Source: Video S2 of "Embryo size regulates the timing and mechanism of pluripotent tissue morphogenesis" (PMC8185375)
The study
The authors ask whether the number of cells affects when and how the early mouse embryonic tissue takes shape. They use mouse embryos of different sizes and, as a model of the epiblast, three-dimensional aggregates of mouse embryonic stem cells (ESCs) of different sizes.

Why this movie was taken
It is one of three live recordings, of a small, a medium and a large ESC aggregate. This is probably the medium one, grown in Matrigel (a source of basement membrane) after removal of naive pluripotency factors. The cells were induced to express GFP-tagged PODOCALYXIN, a luminal protein (shown in gray/white). SYTOX in the medium marks dead cells (green). Single panel, apparently over a gray transmitted-light image. The printed clock runs from 24 to 92, in hours after factor removal; 69 frames, so about 1 h apart. Scale bar 50 µm.

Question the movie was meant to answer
Where and when do PODOCALYXIN signal, any internal space and cell death appear in the aggregate, and how do they relate in time?

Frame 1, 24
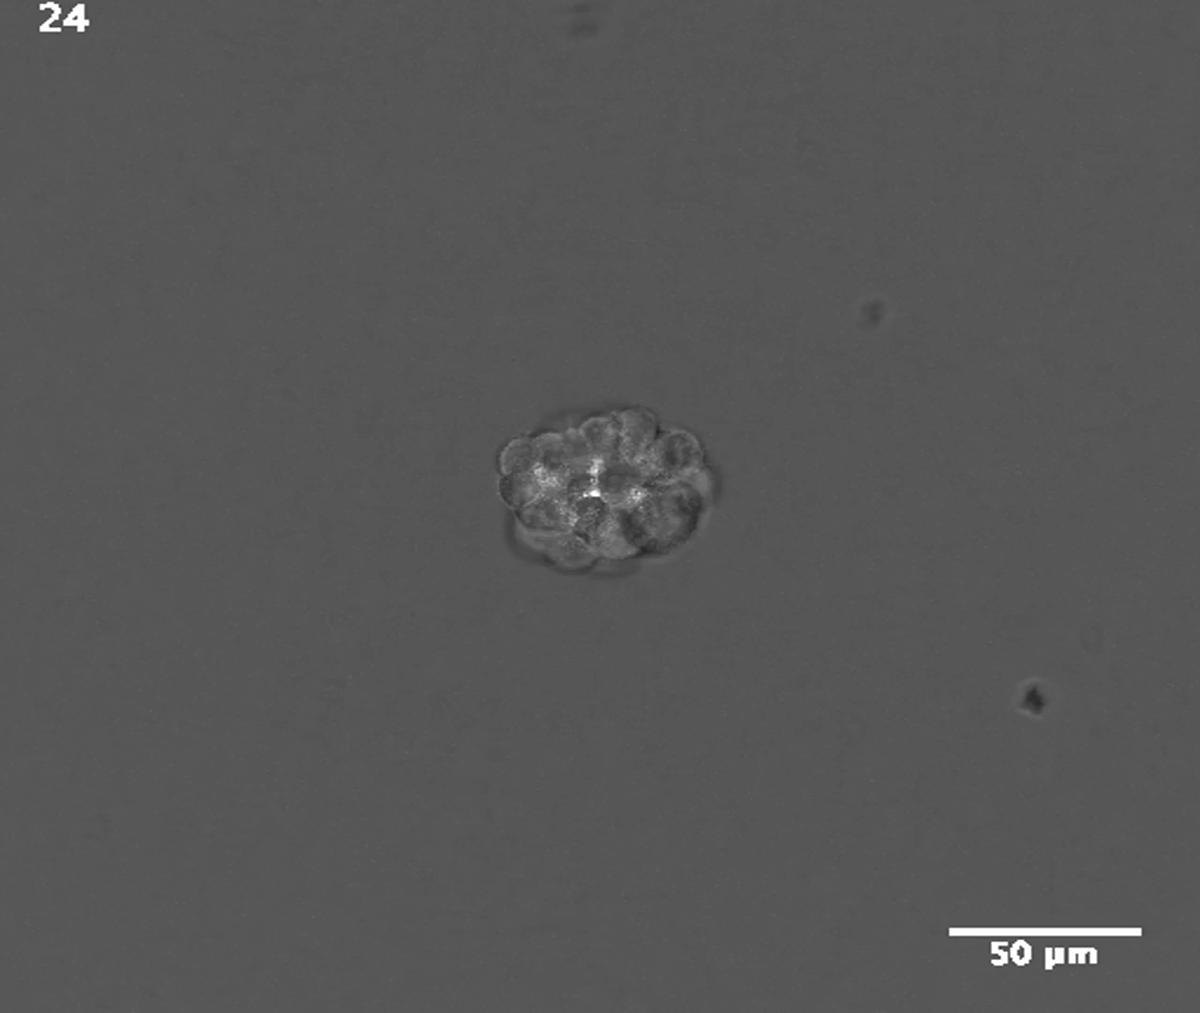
The embryonic stem cells, a stand-in for the epiblast, have begun sending PODOCALYXIN to the aggregate's interior, but have not yet organised around one shared cavity. In the mouse embryo and in similar cultures, basement membrane acting through integrins lets cells leaving naive pluripotency organise into a polarised rosette (PMC3991392); integrin β1 may be needed more to maintain the apical–basal axis than to start it (PMC7966855). The cells deliver PODOCALYXIN, a negatively charged, anti-adhesive sialomucin, to the apical side, where membranes separate and fluid collects. Here Matrigel supplies the outer cue. With more cells, some lie away from the matrix, so the movie tests whether they join one epithelium, form separate lumens, or die and are cleared.

At 24 h the aggregate is about 55 by 40 µm, and its outer cells still bulge as separate rounded lobes, so the surface has not smoothed into an epithelium. PODOCALYXIN is brightest at a short central junction between cells, with weaker, grainy clusters to either side. These are probably vesicles or small apical patches, suggesting that several sites are polarising at once, although one optical plane cannot show whether they connect. No clear open space is resolved, and no SYTOX-positive cell is evident, so PODOCALYXIN accumulation here precedes any visible cavity or death.

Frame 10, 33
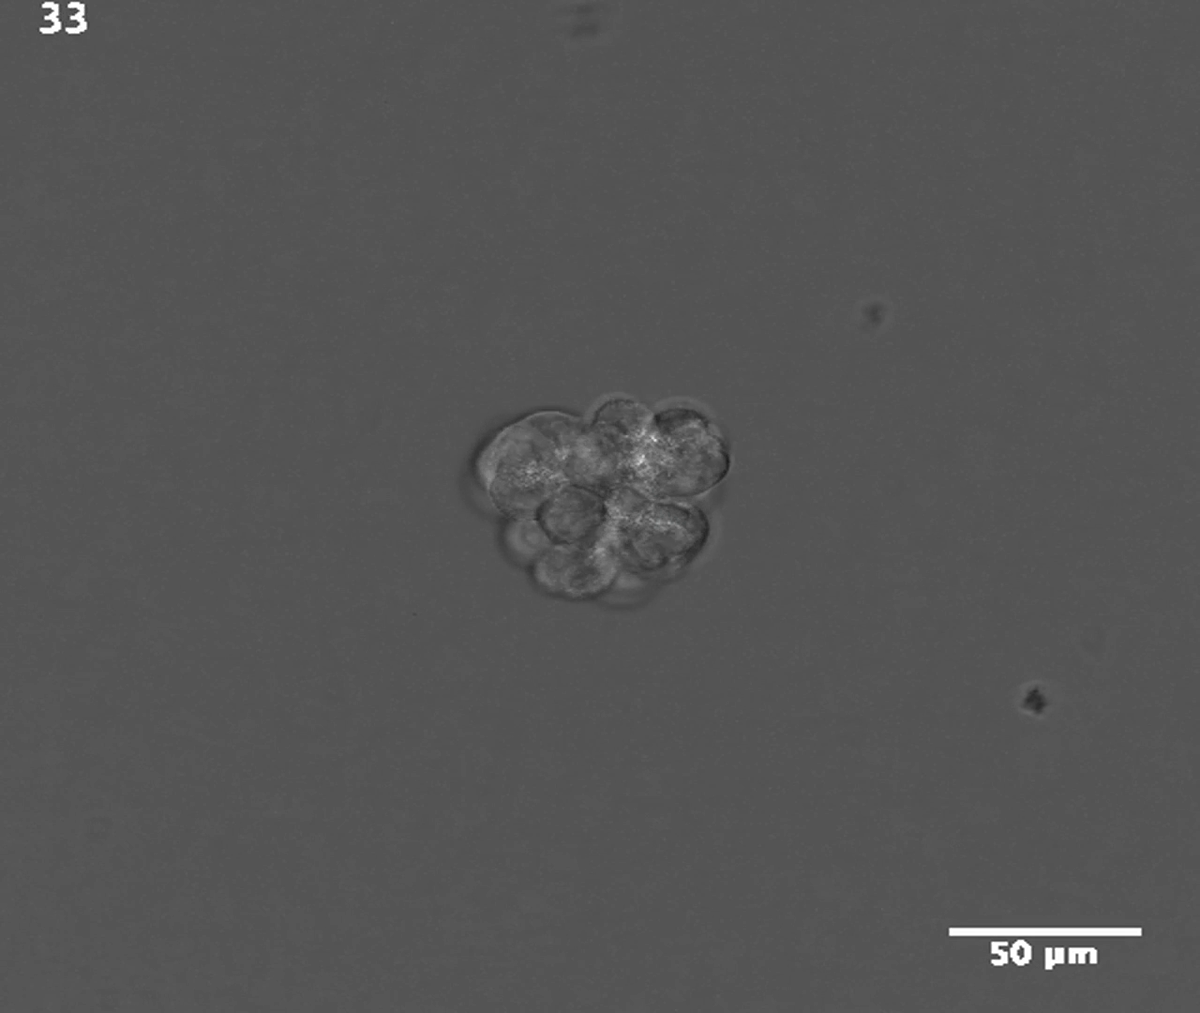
The aggregate is growing and rearranging, but its cells still polarise in separate neighbourhoods and have not settled on one apical centre. It enlarges to about 66 by 52 µm, and its outlined area rises by about 40%. If depth kept pace, volume rose roughly 1.6-fold, which fits somewhat less than one full round of proliferation in fast-cycling ESCs, although turning or flattening could contribute.

The bright central PODOCALYXIN patch is gone from this plane by 26 h, so it was not a stable lumen site here; it may have been dispersed by moving or dividing cells, or have rotated out of focus. Signal then concentrates in the left-hand cells until about 32 h, while grainy and short linear deposits build in the upper-right and lower-right lobes. These are probably vesicles and small apical contacts.

Around 32–33 h the small left-hand bulges give way to one broader, smoother lobe, suggesting local compaction, while deep clefts persist elsewhere. There is still no resolved cavity or SYTOX-positive cell, so PODOCALYXIN redistribution proceeds without visible death.

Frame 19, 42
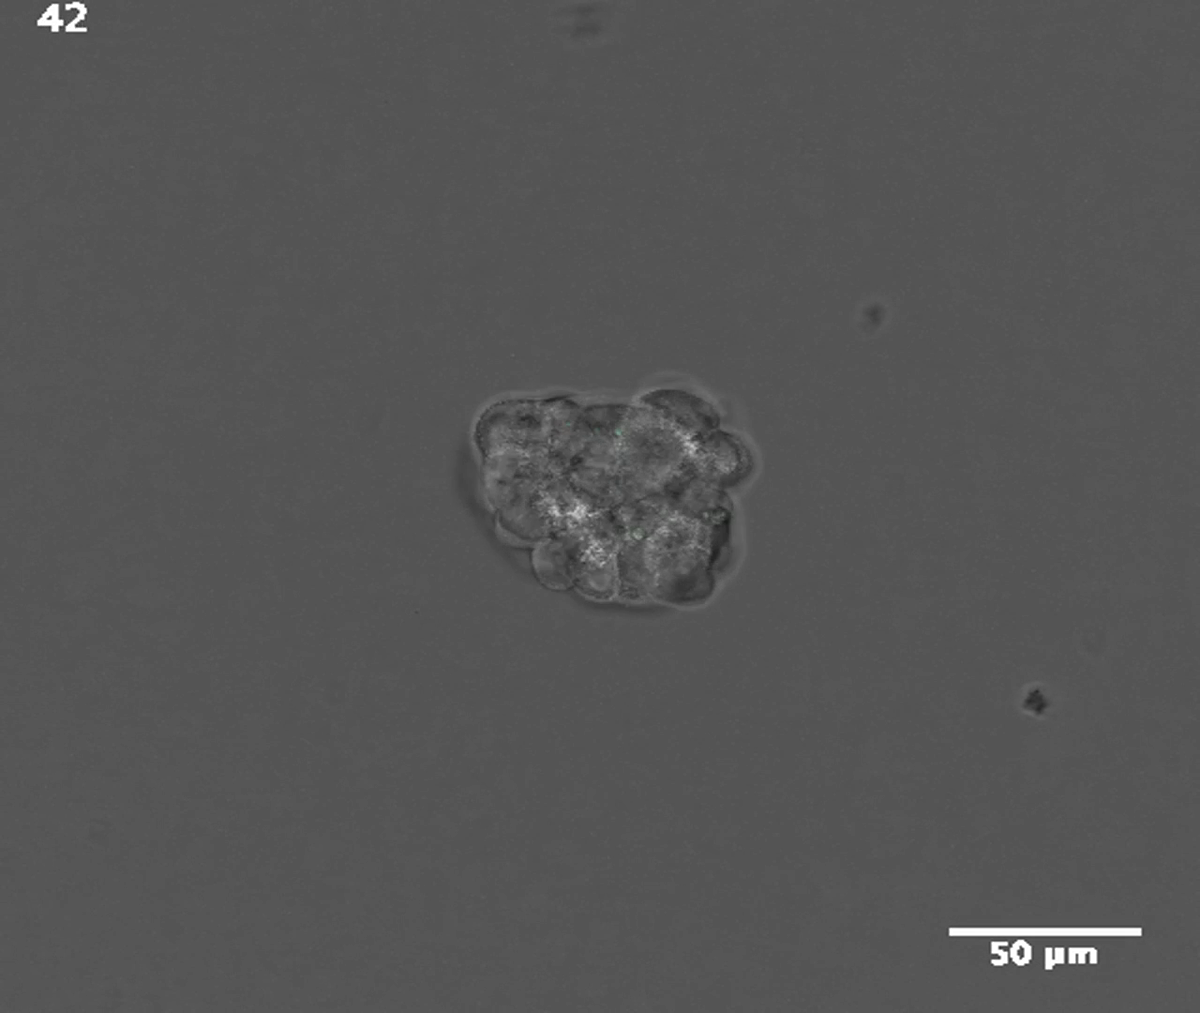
The cells are packing into a more continuous mass, but they still have several PODOCALYXIN sites instead of one shared apical surface. The deep clefts of 33 h largely close by 38–39 h, probably as dividing cells fill the gaps and cadherin contacts spread. Small rounded cells still bulge from the rim, and the aggregate grows only modestly, to about 74 by 58 µm. The left-hand smoothing I called local compaction was brief: that lobe was subdivided again by 34 h.

PODOCALYXIN foci rise and fade within hours: left and lower-right patches at 38 h, a compact left-hand focus at 39 h, scattered small foci at 40 h, then lower-left and upper-right patches at 42 h. Such turnover suggests competing, unstable apical sites, though cells moving through the focal plane could contribute.

The first faint SYTOX specks appear inside and near the right edge at 42 h. They are smaller than nuclei, so possibly dead-cell fragments. No cavity is resolved, so PODOCALYXIN clustering clearly came before both.

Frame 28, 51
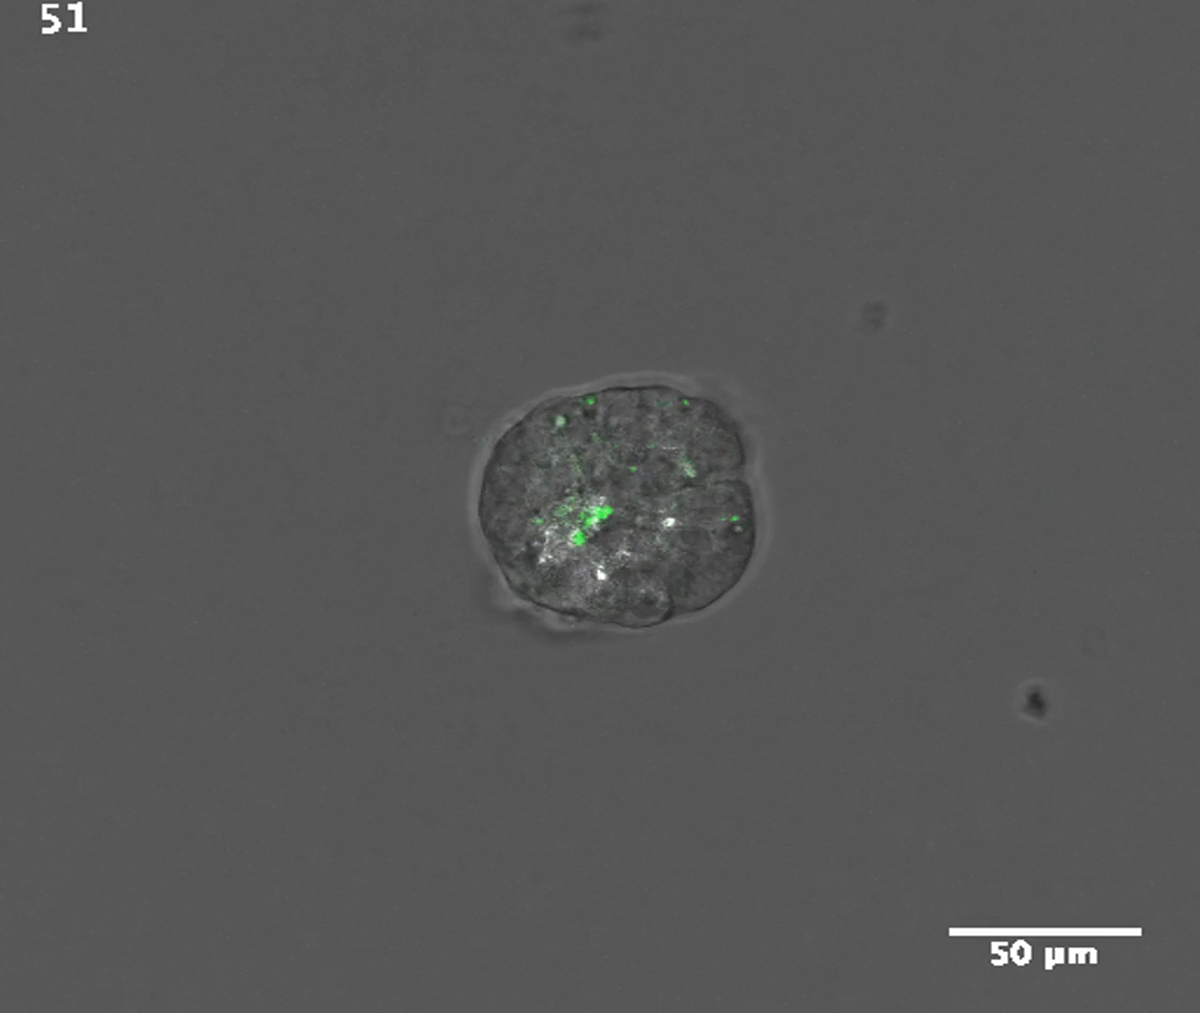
The outer cells are merging into one smooth-surfaced tissue, while death becomes conspicuous inside. The small rim bulges merge into a few broad lobes by 44–45 h. Most of the clefts between these lobes then close from 46 to 50 h, leaving one notch on the right at 51 h. The cleft closure noted at 38–39 h was therefore incomplete or temporary. At about 72 by 63 µm the aggregate has rounded more than grown, probably through cell–cell adhesion, surface tension and a more continuous basal layer on Matrigel.

SYTOX specks remain few until 45 h, multiply from 46 h, stay scattered at 48 h, then give way by 49 h to a bright interior cluster, about 14 µm long, that persists to 51 h. Its clumps look like fragmented nuclei. Inner cells may be dying for lack of matrix contact, and losing integrin β1 does kill such cells (PMC7966855), though debris may also be collecting there. Death is not confined to the interior: at 47–48 h a round, granular SYTOX-positive body about 6 µm across lies in the outer layer near the rim. PODOCALYXIN borders the interior cluster, with separate foci elsewhere. Debris could occupy a narrow lumen, but no open cavity is resolved, so the order so far is PODOCALYXIN, then death.

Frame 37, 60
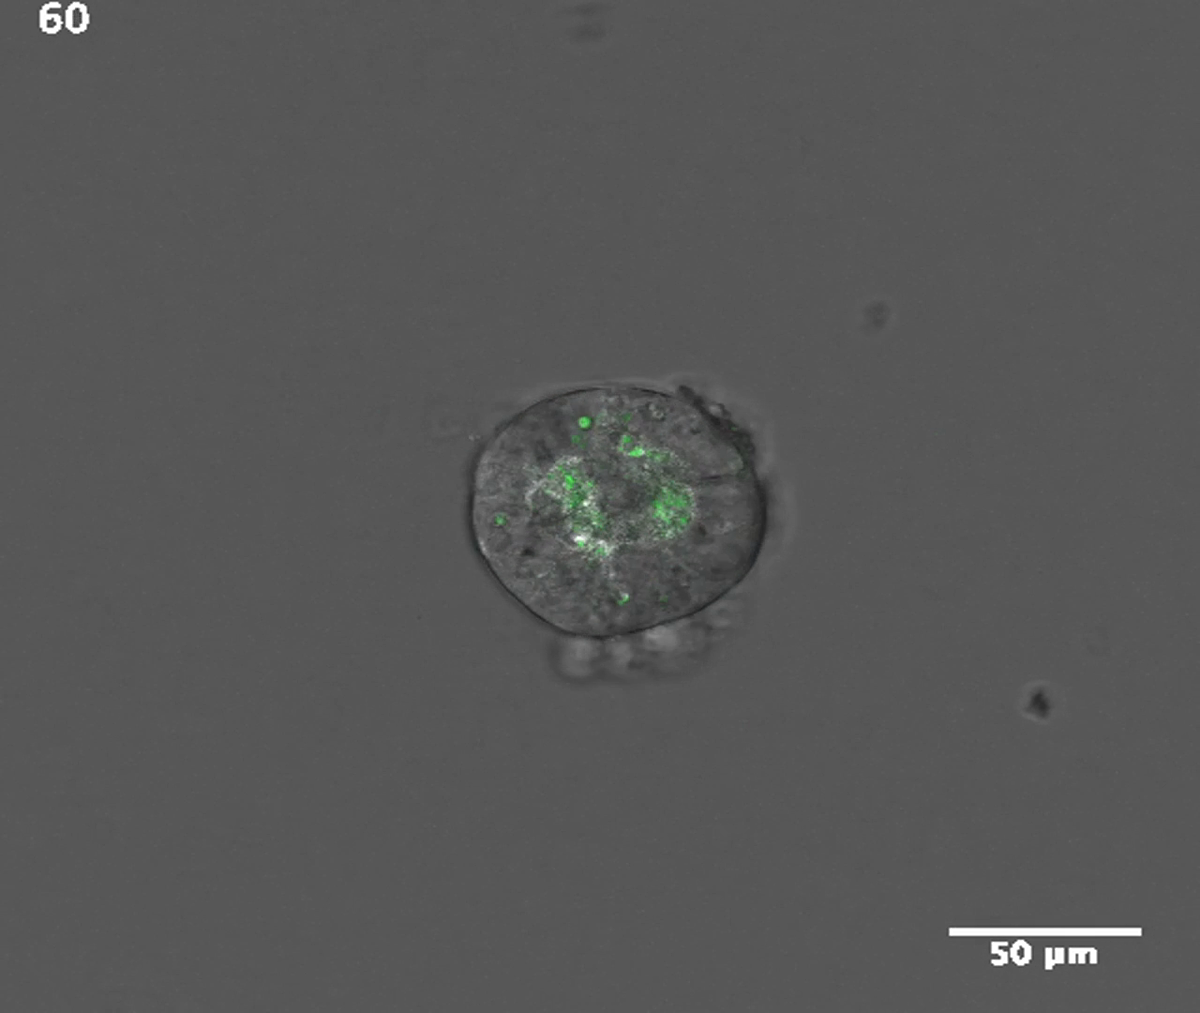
The outer cells are now acting as an epithelium with an inward-facing apical side, and they are probably opening narrow lumens between themselves and a remaining inner core. The notch closes by 54 h and the rim is smooth by 56 h, when fine cell borders run inward from it, consistent with elongated, radially aligned cells.

PODOCALYXIN resolves into two small ring-like outlines by 54 h, the larger about 10 µm across. By 56–58 h it borders two broader inner domains, strongest on their outward sides, with SYTOX specks within them. At 60 h these domains lie about 15 µm inside the rim, and signal arcs between them around a central cell mass, so they may be joining. The SYTOX clump has become many fine specks, probably fragments shed into the luminal spaces by dying inner cells.

Growth is slight (about 76 by 64 µm), so reorganisation dominates. The domains look debris-filled: likely first lumens, but no clear fluid-filled cavity yet.

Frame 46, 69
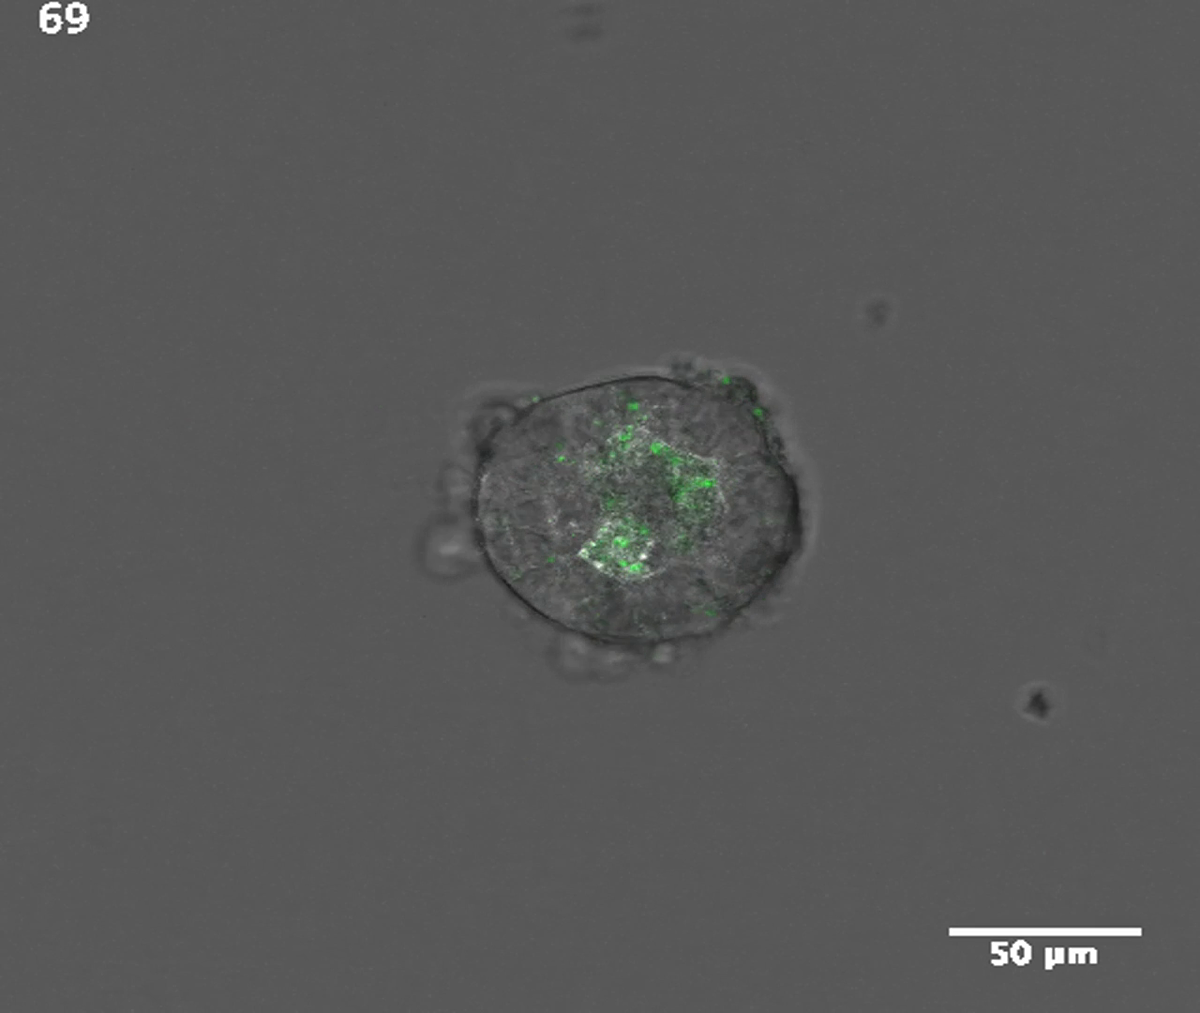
The outer epithelium has joined its apical sites into one debris-filled central compartment, then begun folding its wall into it. By 62 h, PODOCALYXIN borders a single domain about 35 µm across, with SYTOX fragments ringing a duller core; by 64 h they are scattered across nearly all of it. This supports the earlier idea of merging lumens, and suggests that the inner cells are being lost while the outer cells survive, perhaps because they touch matrix. Fine cell borders radiating to the rim fit a polarised wall around it.

From 66 h PODOCALYXIN concentrates at corners, and the left wall bulges inward. By 69 h the domain is pinched into a lower pocket, about 19 by 16 µm and strongly outlined, and a weaker upper-right part. Crowding of proliferating cells could buckle the wall, though tilt through the focal plane could also contribute. The aggregate reaches about 83 by 71 µm. A shared PODOCALYXIN-lined compartment therefore follows death, but no clear, debris-free cavity is resolved.

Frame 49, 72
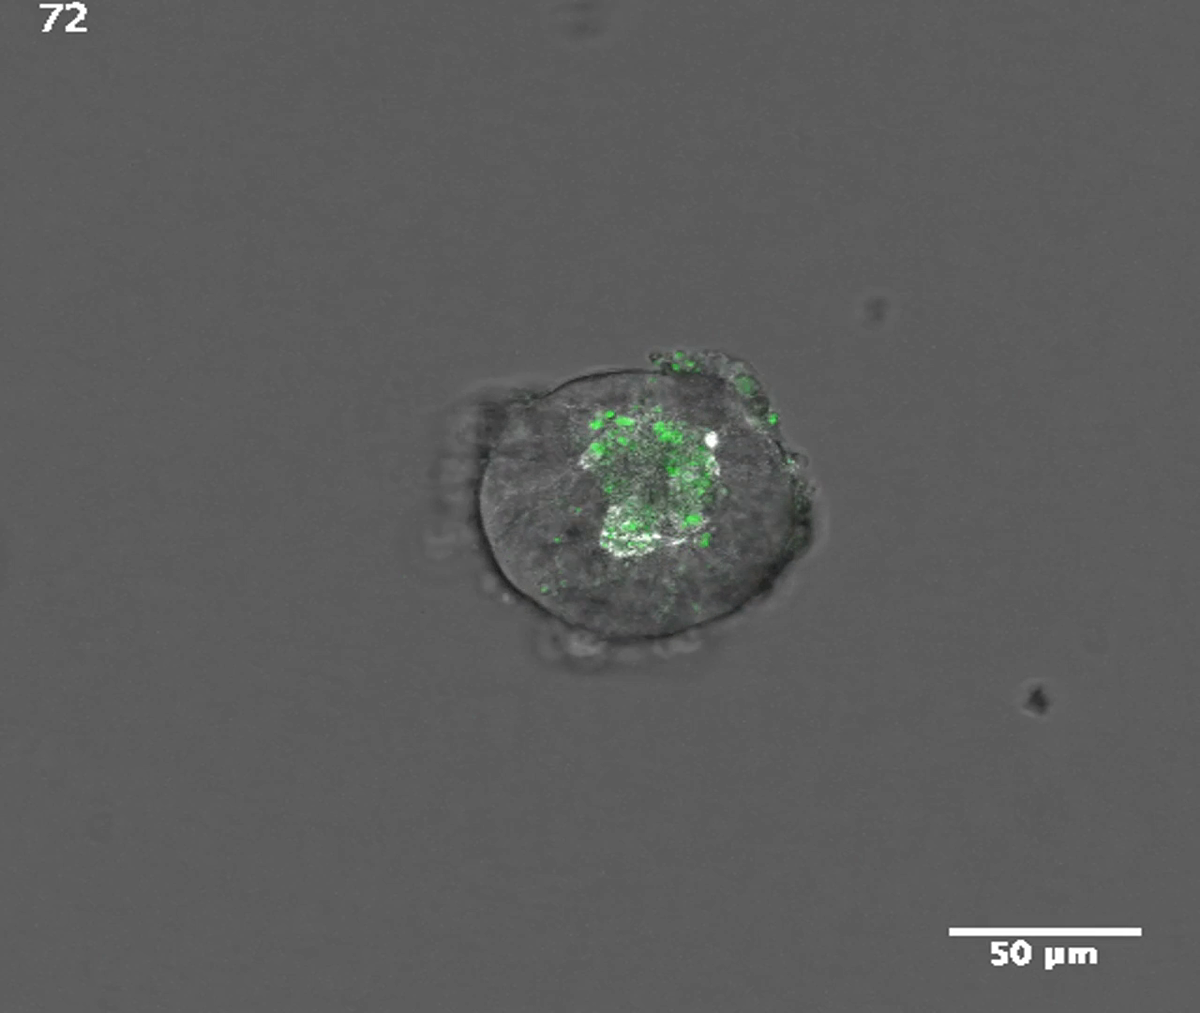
The outer epithelium is keeping one shared apical compartment and reinforcing its PODOCALYXIN lining. The pinch I described at 69 h did not divide it: by 70 h the domain is continuous again, about 36 by 39 µm at 72 h, although an inward bulge of the left wall persists. Focal-plane tilt or flexing of the wall probably exaggerated the earlier separation.

PODOCALYXIN becomes a strong, nearly continuous line along the lower border, and a compact focus about 4 µm across appears at the upper-right corner by 70 h and stays there. This is steadier than the early, short-lived foci and suggests more settled apical delivery, although the focus could be a small fold or a shed, strongly expressing fragment.

SYTOX fragments still pack the compartment, mostly around a duller core. Brief patches within the wall may be dying or engulfed cells. SYTOX-positive rounded cells also gather on the upper-right outer surface, so death is not only internal. Overall size barely changes, and no clear cavity is resolved.

